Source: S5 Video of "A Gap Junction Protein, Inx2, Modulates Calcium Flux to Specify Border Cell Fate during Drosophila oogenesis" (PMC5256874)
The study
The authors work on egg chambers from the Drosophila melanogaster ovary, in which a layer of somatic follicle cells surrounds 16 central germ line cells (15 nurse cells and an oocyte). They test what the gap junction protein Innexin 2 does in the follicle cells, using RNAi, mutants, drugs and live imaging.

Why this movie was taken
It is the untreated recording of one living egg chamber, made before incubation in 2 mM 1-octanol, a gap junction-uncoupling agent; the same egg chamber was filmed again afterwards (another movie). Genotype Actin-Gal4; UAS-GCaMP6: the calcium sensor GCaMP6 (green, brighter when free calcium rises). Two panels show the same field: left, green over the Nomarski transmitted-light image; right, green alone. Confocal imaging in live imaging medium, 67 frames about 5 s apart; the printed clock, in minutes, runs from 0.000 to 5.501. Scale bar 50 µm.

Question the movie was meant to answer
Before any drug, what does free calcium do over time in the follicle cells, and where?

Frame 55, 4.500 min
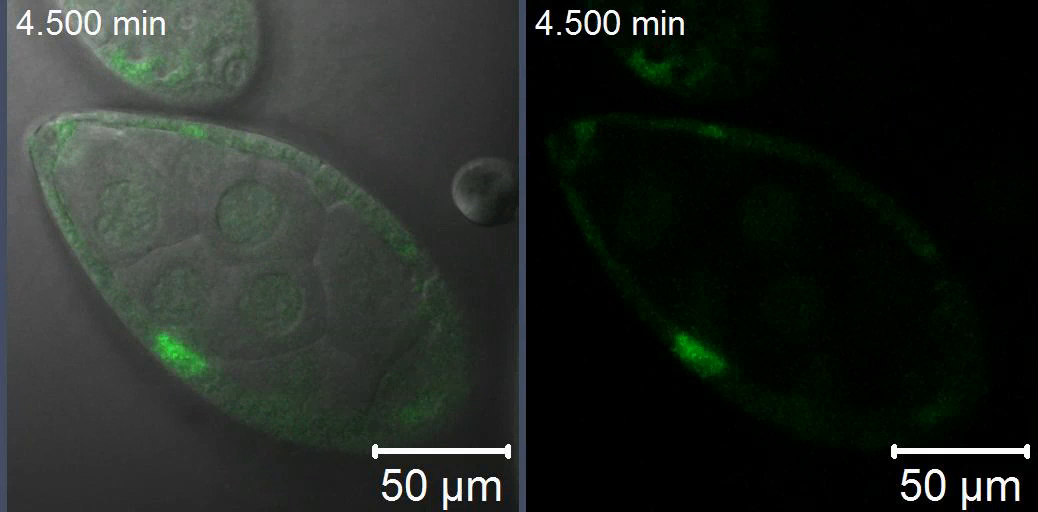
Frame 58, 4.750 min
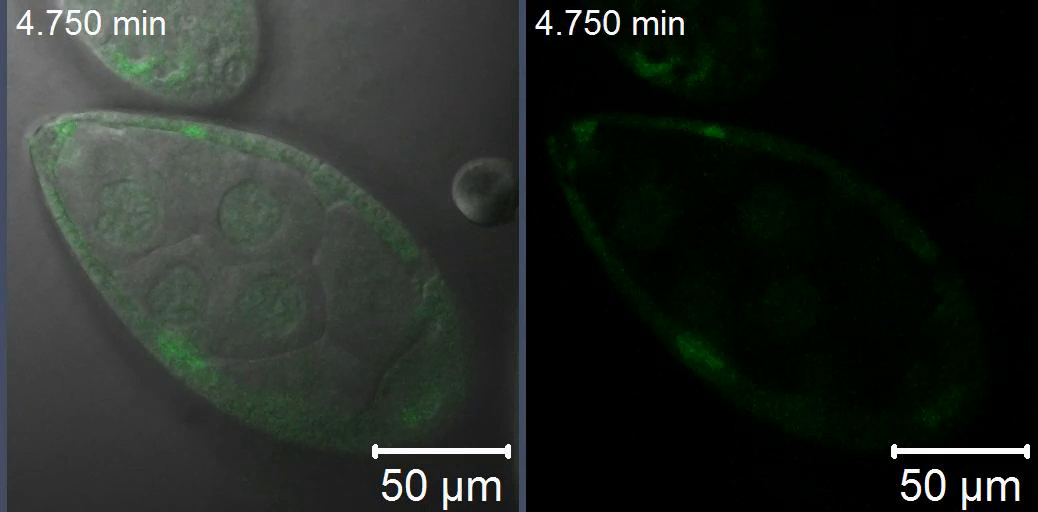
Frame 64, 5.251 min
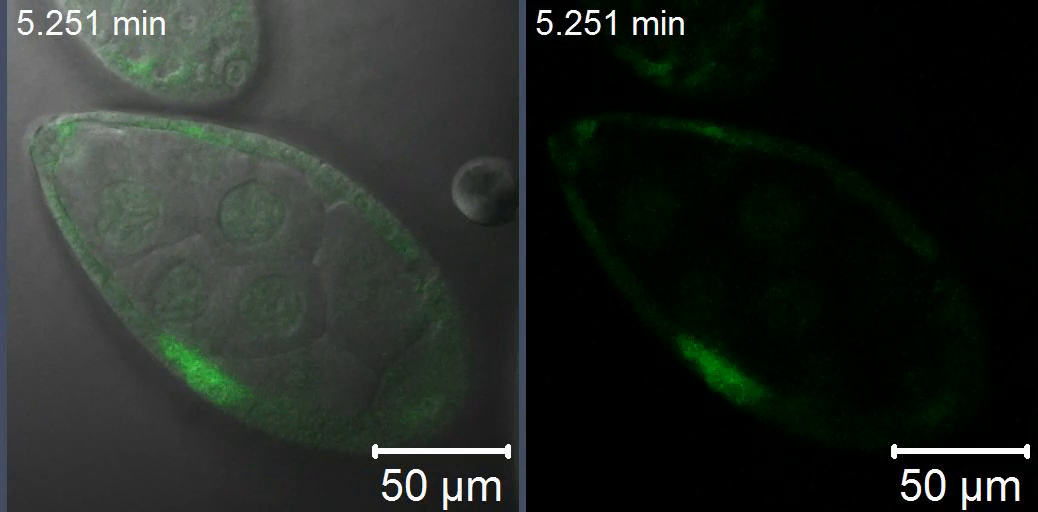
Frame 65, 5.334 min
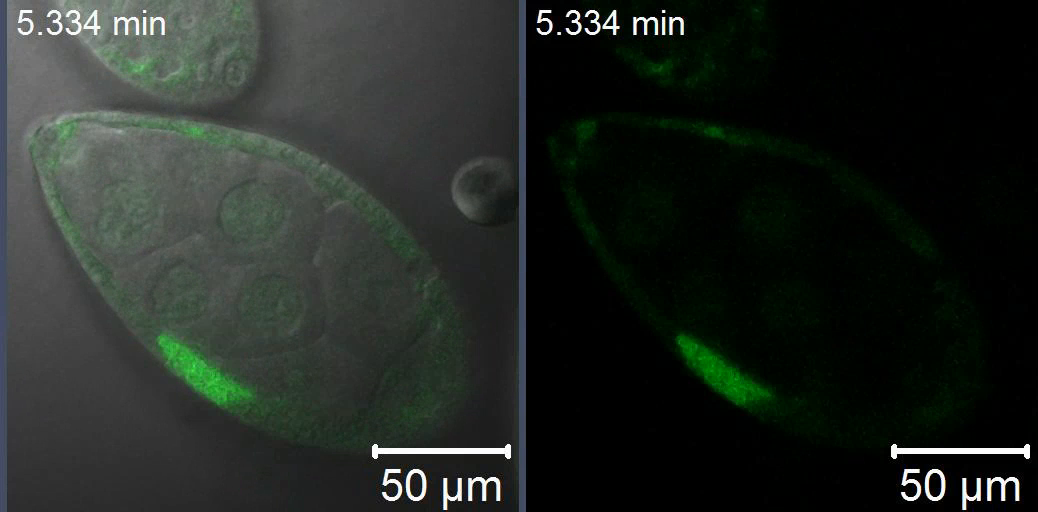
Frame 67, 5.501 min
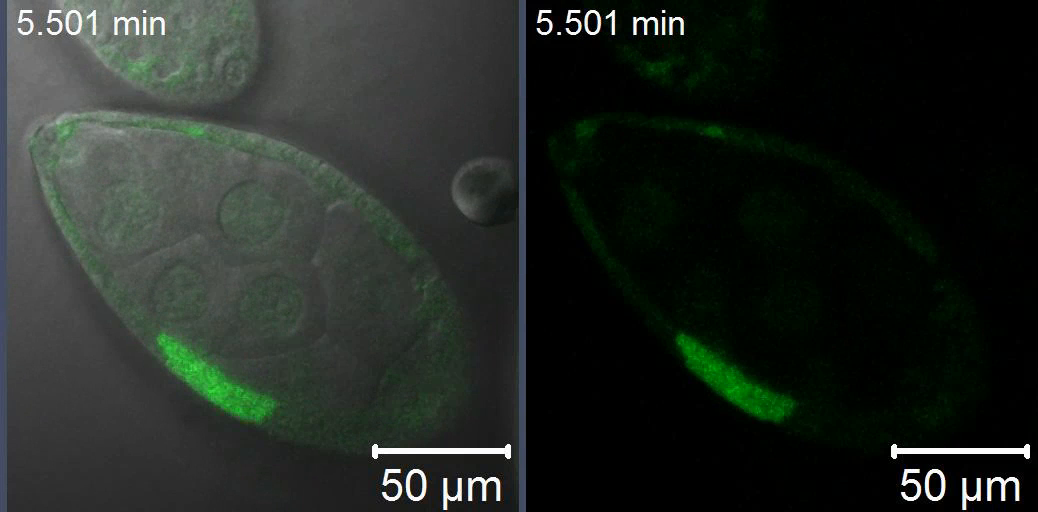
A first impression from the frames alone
The second recorded firing appears to begin as a thin apical strip before filling the cells' full thickness. Seen: at 5.167 min the new rise is a thin strip about 25 µm long lying toward the germ line side of the epithelium; 5 s later the signal fills much more of its thickness, and by 5.334 min nearly all of it. At 4.500 min the same site already filled the thickness in the first frame it was caught. Known: follicle cells face the germ line with their apical side. Inference: release may start apically, near contacts with nurse cells or at apical ER, then sweep basally. The same event would be a candidate for a germ line trigger. Only one frame catches the strip, and an oblique cut through a cell could mimic it.

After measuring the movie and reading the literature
Calcium lights inner edge first; apical start unproven
In one fly egg chamber, two of two calcium firings caught starting on one flank lit the inner side of the cell layer before the outer side, which is more likely a slow cell-to-cell wave seen in a slanted optical slice than release starting at the inner end of each cell, although the slant was not directly measured.

What could not be tested comes first: nothing here shows directly how the follicle sheet is tilted at the flank or how many cells lie across it. The cause of the strip is therefore inferred.

What is seen is solid. At frame 63 calcium rises along the inner part of the green band, and the outer part follows. The outer edge lags by 5.0-8.6 s in 8 of 8 bins between s = 12 and 44 µm, but by about 2 s or less in the three end bins. The earlier firing is inner-first too, so 2 of 2 flank onsets in this one egg chamber agree. Drift, focus, saturation and scan order do not explain it.

"Inner edge of the band" equals "apical end of the cell" only if the sheet is cut squarely. The active band here is 8-10 µm thick against 4-7 µm in the six other events measured, and posterior activity looks face-on. The active area grows as a wedge, outward at about 1.2 µm/s and sideways at about 0.6-1.6 µm/s, close to slow gap-junction waves in wing discs. A wave moving from cell to cell through a slanted slice accounts for this, and I give it about 60%.

Several measurements go against that reading. The resting width is unreliable because the interior is bright. In the first firing the inner side falls later as well as rising earlier, which a simple passing wave does not predict. The S6 flank, thin and drug-treated, leads slightly on the inner side in 3 of 3 segments. The contrary evidence from thin sections is only 2 events, in S3 and S7, neither with a consistent inner lead; two other events were already at peak when caught. Sampling at 5 s cannot exclude fast apical-to-basal waves.

A germ line trigger is neither shown nor excluded. The interior beside the strip brightens by about 2 grey levels in the same frame as the first firing and stays raised until the second. No step precedes either firing, and blur from overlying cells could cause it. The same group later reported nurse-follicle coincidences and zpg RNAi effects, so the idea itself is not new.

The source paper reports waves spreading between follicle cells and prints this movie in Fig 5E without the strip. The delay is unreported in what I read. I class the apparent apical start as a likely section effect; a faster z-stack with a membrane marker would decide.

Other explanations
1. Apical-first release in each cell, about 20%. For: 2 of 2 flank onsets inner-first; slower inner decay in the first firing; slight inner lead in S6; Inx2 is apical and apico-lateral. Against: no consistent lead in 2 of 2 thin-section events; lag small at the ends of the active stretch; several seconds is slow for spread within one cell (inference).
2. Germ line trigger, about 10%. For: the interior ROI beside the strip rises from about 2.7 (frame 54) to 5.0 in the same frame as the first firing and stays at 4.6-5.4 through frames 58-62, before the second firing, against a quiet SD of 0.23; this is unexplained. Nurse-follicle coincidences were later published. Against: no step before either firing (2.6, 2.7, then 5.0; 5.4, 4.9, then 6.5); the second ROI shows no earlier rise. Out-of-focus follicle cells or display/compression could make a 2-level step. Coincidence within 5 s cannot be ordered.
3. A separate thin cell or second row firing first, about 8%: no cell borders visible.
4. Raster, drift, focus or saturation, under 2%.

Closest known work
PMC8330916 (opened) is nearest for the germ line idea: same group and sensor; nurse-cell flux coincides with, precedes or follows flux in neighbouring follicle cells; zpg RNAi makes follicle flux dimmer and longer. No depth-resolved onset in the part read.
PMC5256874 (source, passages read) is nearest for the wave: same movie, lateral cell-to-cell spread; inner-first strip not described.
PMC4980486 (opened): slow InsP3R/Inx2 waves, wing disc, 0.5-0.8 µm/s.
PMC2631599 (opened): Inx2 at apical follicle-germ line contacts; no calcium timing in passages read.
PMC8352588 (opened): true apical initiation in mouse salivary acini under nerve stimulation.
PMC5317010 (not opened, abstract only): disc spikes and waves.
Left as new: only the inner-to-outer delay of about 6 s in one egg chamber, whose cause is untested.

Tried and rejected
Rejected: raster timing, drift, focus change, saturation.
Inner/outer fraction of peak at first frame, by segment: S3 frame 41 0.91/0.78, 0.48/0.52, 0.11/0.14; S7 frame 37 0.86/0.88, 0.95/0.92, 0.67/0.82; S6 frame 11 0.78/0.62, 0.60/0.58, 0.27/0.16.
Uninformative: S5 frame 43 and S3 frame 66, both sides already at peak when first caught. S3 frame 6 had negative baselines; one segment was inner-led (0.73/0.28), two were equal.
S12 frame 18: one corner, toward the outer side, brighter, viewed only.
Resting-band width as proof of tilt: downgraded (bright interior, radial cuts). Not run: inx2 RNAi (S4), S8, S10, S11.

